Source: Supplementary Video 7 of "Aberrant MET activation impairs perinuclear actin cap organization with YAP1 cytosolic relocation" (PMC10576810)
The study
The authors work with LoVo, a human colorectal cancer cell line whose MET receptor is uncleaved and constitutively phosphorylated without ligand. They knock out MET with CRISPR/Cas9 and compare the knockout with the parental (MET+) cells, asking how MET signalling relates to actin organisation, nuclear shape and cell movement.

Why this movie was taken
It is an example from the random-motility experiment and shows MET-knockout LoVo cells; a separate movie shows the MET+ cells. Cells were plated in full medium in 96-well plates, left for 12 h, then imaged live on a Phasefocus Livecyte system (ptychographic quantitative phase imaging, 10x) for more than 48 h, with an image every 1-4 h. The exact interval for this file is not stated. It is a small single-panel greyscale field (116 by 124 pixels), with no fluorescent marker described; brightness is expected to reflect the phase delay through the cell (thickness and density). No clock or scale bar is evident in the frames seen. Many frames of the file are repeats (about 49 distinct of 175).

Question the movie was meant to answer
How do LoVo cells lacking MET move over time when migrating freely, in path, speed and shape?

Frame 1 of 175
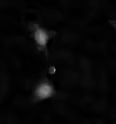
Two LoVo colorectal cancer cells lacking MET sit largely apart on the plastic, each free to move without a continuous sheet of neighbours pulling on it. In parental LoVo cells, uncleaved MET is phosphorylated without ligand. In other epithelial cells, active MET feeds Ras-ERK, PI3K and Rac pathways that drive actin polymerisation at the leading edge and turnover of adhesions. A cell crawls when it extends protrusions, anchors them and retracts its rear, so the movie asks how much of that cycle continues without MET.

With contrast set by phase delay, each cell shows a thick central body, probably the nucleus and surrounding cytoplasm, and much thinner margins. The upper cell is attached and probing in several directions: its elongated body carries short, thin extensions on different sides, and a fine process points toward the lower cell, with no single dominant front. That process could be a protrusion, a retraction fibre or the remnant of an earlier contact. The lower cell is more compact, with a low skirt tapering away from its neighbour, so it is probably less spread. The small ring-like body between them is far smaller than either cell, perhaps a shed or apoptotic fragment. Whether either cell is travelling cannot be judged yet.

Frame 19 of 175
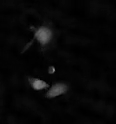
The lower MET-knockout cell divides, so losing MET has not stopped these cells from cycling. It first pulls in its thin margins and becomes a sharply outlined, phase-dense sphere; in dividing cells generally, adhesions are dismantled while cortical actomyosin and osmotic pressure stiffen and round the body. By the next distinct image there are two smaller cells side by side, so cytokinesis fell between images. The daughters re-attach out of step: one is already flat and elongated while its sister is still round, then the sister extends tapered points at both ends. Their separation so far comes mainly from division and respreading, and shouldn't be counted as migration.

The upper cell has remodelled rather than travelled. Its process facing the lower cell has been replaced by, or swung into, a long, thin tail on one side, opposite a faint, broad margin. That suggests emerging front-rear polarity with a slowly releasing rear adhesion, though the body has barely shifted.

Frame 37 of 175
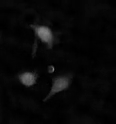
The two MET-knockout daughters now crawl apart, each moving away from its sister, so the machinery for protrusion and rear retraction still works without MET. The flatter daughter is the more clearly polarised: its body advances behind a broad, thin margin while its trailing end stays almost in place and is drawn into a long tail. Probably actin polymerisation carries the front forward while rear adhesions release more slowly than the body moves. Its sister withdraws the point facing the dividing partner, shifts outward by less than a body length, then becomes rounder with fine spikes on that inner side, which could be retraction fibres or new filopodia. Its polarity therefore looks short-lived.

The upper cell stays nearly in place. Its tail sweeps sideways with its tip, which argues against my earlier idea of a fixed, slowly releasing rear adhesion. Its body becomes narrower and denser, its broad margin shrinks, and a blunt new extension appears: continued remodelling with little net travel.

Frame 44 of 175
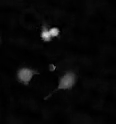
The upper MET-knockout cell now divides too, so both original cells have completed a division without MET. It first withdraws its blunt extension and rounds into a phase-dense sphere, leaving only a faint trace of its long tail, probably a retraction fibre still holding it to the plastic. By the next distinct image two smaller, equally dense daughters touch; cytokinesis again fell between images. They have barely flattened, but one already has a ragged edge and a thin fan, probably early blebbing or protrusion as it re-attaches. The narrowing I described as continued remodelling may have been the start of mitotic rounding.

The polarised older daughter keeps advancing in the same direction. Its tail tip stays almost fixed while the tail thins, supporting slow rear release, but its broad front shrinks as the body becomes more compact. Its sister shifts slightly outward and its inner spikes give way to a single process pointing back toward the other daughter, either trailing or newly extended.

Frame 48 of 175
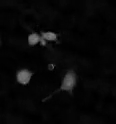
The newest MET-knockout daughters are leaving their mitotic shape and re-spreading. Their phase delay falls sharply as each covers more of the plastic, which fits cell flattening as the cortex relaxes and adhesions re-form. One lengthens along the line joining the sisters and puts out fine processes at its outer end; the other stays blockier, with a faint thread beyond it. Their bodies have moved apart but still meet at a narrow bridge bearing a small lobe. This could be a late intercellular bridge before abscission, a persistent cell contact or a bleb, so I would not yet call it migration.

The older sisters have slowed. The rounder one pulls its inward process back to a stub and becomes smoother, so that process was not a lasting new front. The polarised one narrows, barely advances and grows a short spike beside its tail. Its tail tip keeps its place, so the rear adhesion probably still holds while the front is paused.

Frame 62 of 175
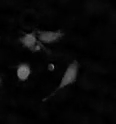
The polarised older daughter resumes crawling, with its steps separated in time: it first sends out a long, thin front, then its thick body, probably containing the nucleus, moves into it. The tail tip hardly shifts while the tail thins and the side spike disappears. Front extension and body translocation therefore still work without MET, while a persistent rear adhesion probably anchors the tail.

Its rounder sister extends one tapered process toward the newest pair, edges that way and reabsorbs it, ending round and phase-dense. Its summed phase delay, a measure of dry mass, is only about two-thirds of what its parent had when she rounded to divide, so weak adhesion explains the shape better than early mitosis; no division is visible.

The newest daughters keep flattening, as their falling phase delay shows. One becomes a spindle with a ragged outer tip, while the other spreads a thin skirt around its body. The small lobe now stays with the skirted daughter beside a fine process, and a gap opens between the main bodies. The lobe is about a third as wide as a rounded cell, so it is probably a bleb, protrusion base or pinched-off piece of cytoplasm; midbody remnants from colon cancer cells are far smaller, 200-600 nm [PMC7994562]. Abscission itself isn't resolved.

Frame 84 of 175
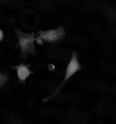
The newest MET-knockout daughters invest in spreading rather than travel. The skirted one flattens into a broad, thin, many-cornered sheet as its central phase delay falls, so lamella formation and multi-point anchorage still proceed without MET. It loses its diagonal process early, then a fine strand spans the gap to its sister. The small lobe drifts away from the skirted daughter and ends against the sister, so I was wrong to assign it to one daughter. A shed bleb or a small piece of cytoplasm pinched off at division fits better than a protrusion base, and the strand could be a residual bridge or new contact.

The polarised older daughter moves its body forward by about two-thirds of a rounded-cell diameter, narrowing behind a tapered front and a late side point. Its tail tip stays fixed while the tail lengthens and thins, so the body can advance without the rear letting go, at the cost of a longer tether.

Its rounder sister stays in place without dividing across several images, then grows fine spikes on opposite sides. This further weakens early mitosis and favours weak spreading without a dominant front.

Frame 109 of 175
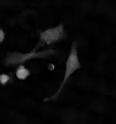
The skirted MET-knockout daughter turns spreading into movement. It draws its thicker ridge into a diagonal, shifts by about one rounded-cell diameter toward the rounder cell and leaves its far corner as a thinning strand that is then lost. Next, broad, very thin sheets extend on opposite sides, turning it into a long bipolar band. Actin-driven lamella extension and rear release therefore both occur without MET, but two opposing fronts probably compete and limit directed travel. A stretched tether still reaches its sister, which becomes blockier and stays put; residual bridge or adhesive contact both remain possible. The lobe shrinks and vanishes against the sister, so it may have been absorbed or shed.

The polarised older daughter flattens and lengthens its front, while its body barely advances. Its tail thickens near the body and bends, with its tip still anchored, so protrusion outpaces translocation.

The rounder cell trades its spikes for blunt lobes, suggesting blebbing and weak adhesion; early death can't be excluded, while mitosis is unlikely because the cell has not gained mass since it rounded. Beside it, a dense round cell appears where a flat neighbour had been, possibly that neighbour rounding up.

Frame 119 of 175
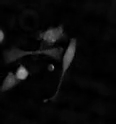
The bipolar MET-knockout daughter is now stretched between two opposing fans. Its middle thins to a narrow stalk while both ends widen with concave edges, as expected if actomyosin tension pulls between separate adhesion sites. One fan reaches almost to the polarised older daughter. This supports competing fronts: the cell extends far but travels little. Its tether to the sister fades to a faint veil, and the sister becomes ragged and thicker at its centre, so it is partly drawing in.

The polarised older daughter's body catches up with its front, which advances only slightly. It loses its side corner and becomes a slim spindle, while the tail thins behind a fixed tip. Translocation follows protrusion, but the rear still does not release.

The small dense neighbour flattens into a tapered cell touching the rounder one, which argues against death. It may be a post-mitotic daughter re-spreading, although no division was seen. The rounder cell's lobe sharpens to a point, but it stays dense and in place.

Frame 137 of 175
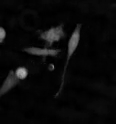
The bipolar MET-knockout daughter resolves its tug-of-war by contracting. Its stalk first thins almost to nothing while both fans hold. Then, within one distinct image, the fan above the rounder cell retracts far inward while the opposite end stays close to its old position, and the cell becomes a short, phase-denser band. Adhesions under one fan probably gave way, letting actomyosin tension pull cytoplasm back toward the middle, so the cell body shifts without a new front. A faint strand now crosses the band from the ragged, stationary sister, perhaps her process or the old tether.

The polarised older daughter crawls about one rounded-cell diameter, one of its longest advances: a tapered front extends, the body follows, and the tip ends slightly splayed. Its tail tip slips forward, mostly in one step, and the bent tail straightens, so I was wrong that the rear does not release; it releases late and partially.

The rounder cell loses its point and becomes a smooth sphere as its neighbour elongates away. Partial detachment explains this better than mitosis, because the cell still has much less dry mass than either parent had when it rounded to divide; no division is seen.

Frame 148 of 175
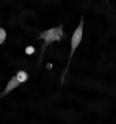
The bipolar MET-knockout daughter loses its spread shape altogether. It pulls into a dense, pear-shaped body with one thin tail at the outer end, turns ragged as small fragments or blebs appear beside it, and ends as a small, very dense, smooth sphere. Strong cortical contraction with loss of adhesion explains the rounding; the shrinkage and ragged stage favour apoptosis over mitosis, though neither is proven. The contraction I read as resolving a tug-of-war may have been the start of this collapse. The strand that crossed it survives, attached to the ragged sister, so it is her process rather than the old tether; it thins and lengthens while her body stays put.

The polarised older daughter now retracts before it protrudes: the tail tip slips forward in two steps and the tail shortens, then the front extends into a fine taper. Its rear can therefore release fully enough to be reeled in.

The rounder cell stays undivided and develops a ring-like dense rim, perhaps a vacuole or phase-unwrapping error, while its touching neighbour narrows and thickens.

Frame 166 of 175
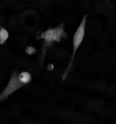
The collapsed MET-knockout daughter is now almost certainly dead. Its phase delay drops sharply within one distinct image, then it stays as a small, grainy, angular remnant that neither moves nor divides. Because phase delay tracks dry mass along the light path, and the remnant hardly widens, it has probably lost its contents through a ruptured membrane, as in late apoptosis or secondary necrosis.

The polarised older daughter advances only slightly. Its tail tip slips forward mainly in one step, shortening the tail, while the front and body edge sideways, so rear release still works without MET but yields little travel.

The ragged sister stays put, grows more small lobes, probably blebs or unstable protrusions, and partly retracts her thin process. The rounder cell remains undivided and edges outward; its dark spot persists off-centre, favouring a vacuole over the unwrapping error I suggested. Its touching neighbour, which had narrowed and thickened, now widens into a thinner, blunt-ended sheet, so it is spreading again.

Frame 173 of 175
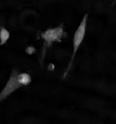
The MET-knockout cells hardly travel over this short interval, and the clearest change is at the surface of the rounder cell. Its dark spot opens onto the edge facing its touching neighbour and breaks into small pits, leaving that edge ragged, while the body stays in place. A vacuole opening at the surface or cortical blebbing could do this, and early death is possible. However, phase errors at such a steep edge could also break up the spot, so my preference for a vacuole is weaker now. The cell still has not divided.

The ragged sister draws in slightly as one side lobe separates from her body, probably a bleb pinching off or a protrusion whose neck has thinned; her thin process stays in place. The polarised older daughter keeps its spindle shape and the dense end of its tail narrows to a fine taper, perhaps a weakening rear adhesion, but its body gains almost no ground. It remains polarised while nearly paused. The dead remnant is unchanged.

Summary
A crawling cell couples protrusion at the front, adhesion, contraction and release of the rear. These MET-knockout LoVo cells perform each visible step, but rarely keep them coordinated. Times are frame numbers; 49 distinct images over a stated run of more than 48 h suggest at least about 1 h between images. Both starting cells divide, the lower by frame 12 and the upper by frame 44, so one division is possible without MET, but none of the four daughters divides again. Of the first daughters, one polarises by frame 37 and crawls in pulses: its front extends, its body follows, and its tail tip holds until about frame 123, then slips forward in steps. Its sister moves away by about one and a half rounded-cell diameters until about frame 51, then stays round and nearly in place. Of the second pair, one spreads into a sheet (84), shifts about one cell diameter while becoming bipolar (109), stretches between two opposing fans (119), contracts (137), then collapses into a dense sphere (148). By frame 151 it has lost about two-thirds of its summed phase delay, probably by apoptosis followed by membrane rupture. Its sister remains ragged and stationary. By frame 173 the surviving cells are nearly paused.

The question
The movie answers this partly. MET-knockout cells can move without MET, but unequally. The polarised daughter's body ends between three and four rounded-cell diameters from where it was at frame 44, on a smoothly curving path, while changing from a compact body with a tail to a long spindle. Most of that comes in two bursts (59-80 and 109-141) separated by a pause. If images are at least 1 h apart, its net speed is no more than about a tenth of a cell diameter per hour. The rounder and ragged daughters change shape with little net travel (84-173). In the companion MET+ example, cells stay mostly compact and shift by roughly half a diameter per image on wandering paths, several times the polarised knockout's typical step. That fits slower, more stretched knockout cells, but it is one small field of each, and some MET+ shifts may be passive drift of weakly attached round cells, so I cannot say how far MET causes the difference.

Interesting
1. Sister cells behave differently: one daughter of the first division crawls and its summed phase delay, a measure of dry mass, rises by more than half; the other stays round and gains almost none after frame 48. They may inherit different adhesions, polarity cues or damage. None of the four divides again in 36 to 46 images, whereas the starting MET+ cells double in mass and divide within about 40. LoVo cells carry mutant KRAS [PMC12897877], which may support growth without MET. The difference between sisters is clear; the cause is a guess. Tracking many sister pairs in both genotypes, with paxillin, actin and cell-cycle reporters, would test it.

2. The crawling cell's tail tip stays at one spot while the body moves well over two cell diameters away (37-119), then slips in steps (123-126, 137-144, 155-159). Adhesion disassembly or rear contractility may limit its release, although long advances happen with the tip still held. I am confident of late release, but not of a MET link. Imaging paxillin and myosin in both genotypes, perturbing FAK, calpain or ROCK, and re-expressing MET would test this.

3. A daughter dies after extreme stretching (119-151), while another cell stays round and undivided for many images with a dark internal spot (148-173). Death is very likely; whether stretching, faulty division or poor survival signalling caused it is unknown. The round cell has too little mass for mitosis to be likely; it could be arrested, vacuolated or dying. Caspase, membrane-integrity and H2B reporters, with dry-mass measurement, would separate these possibilities.

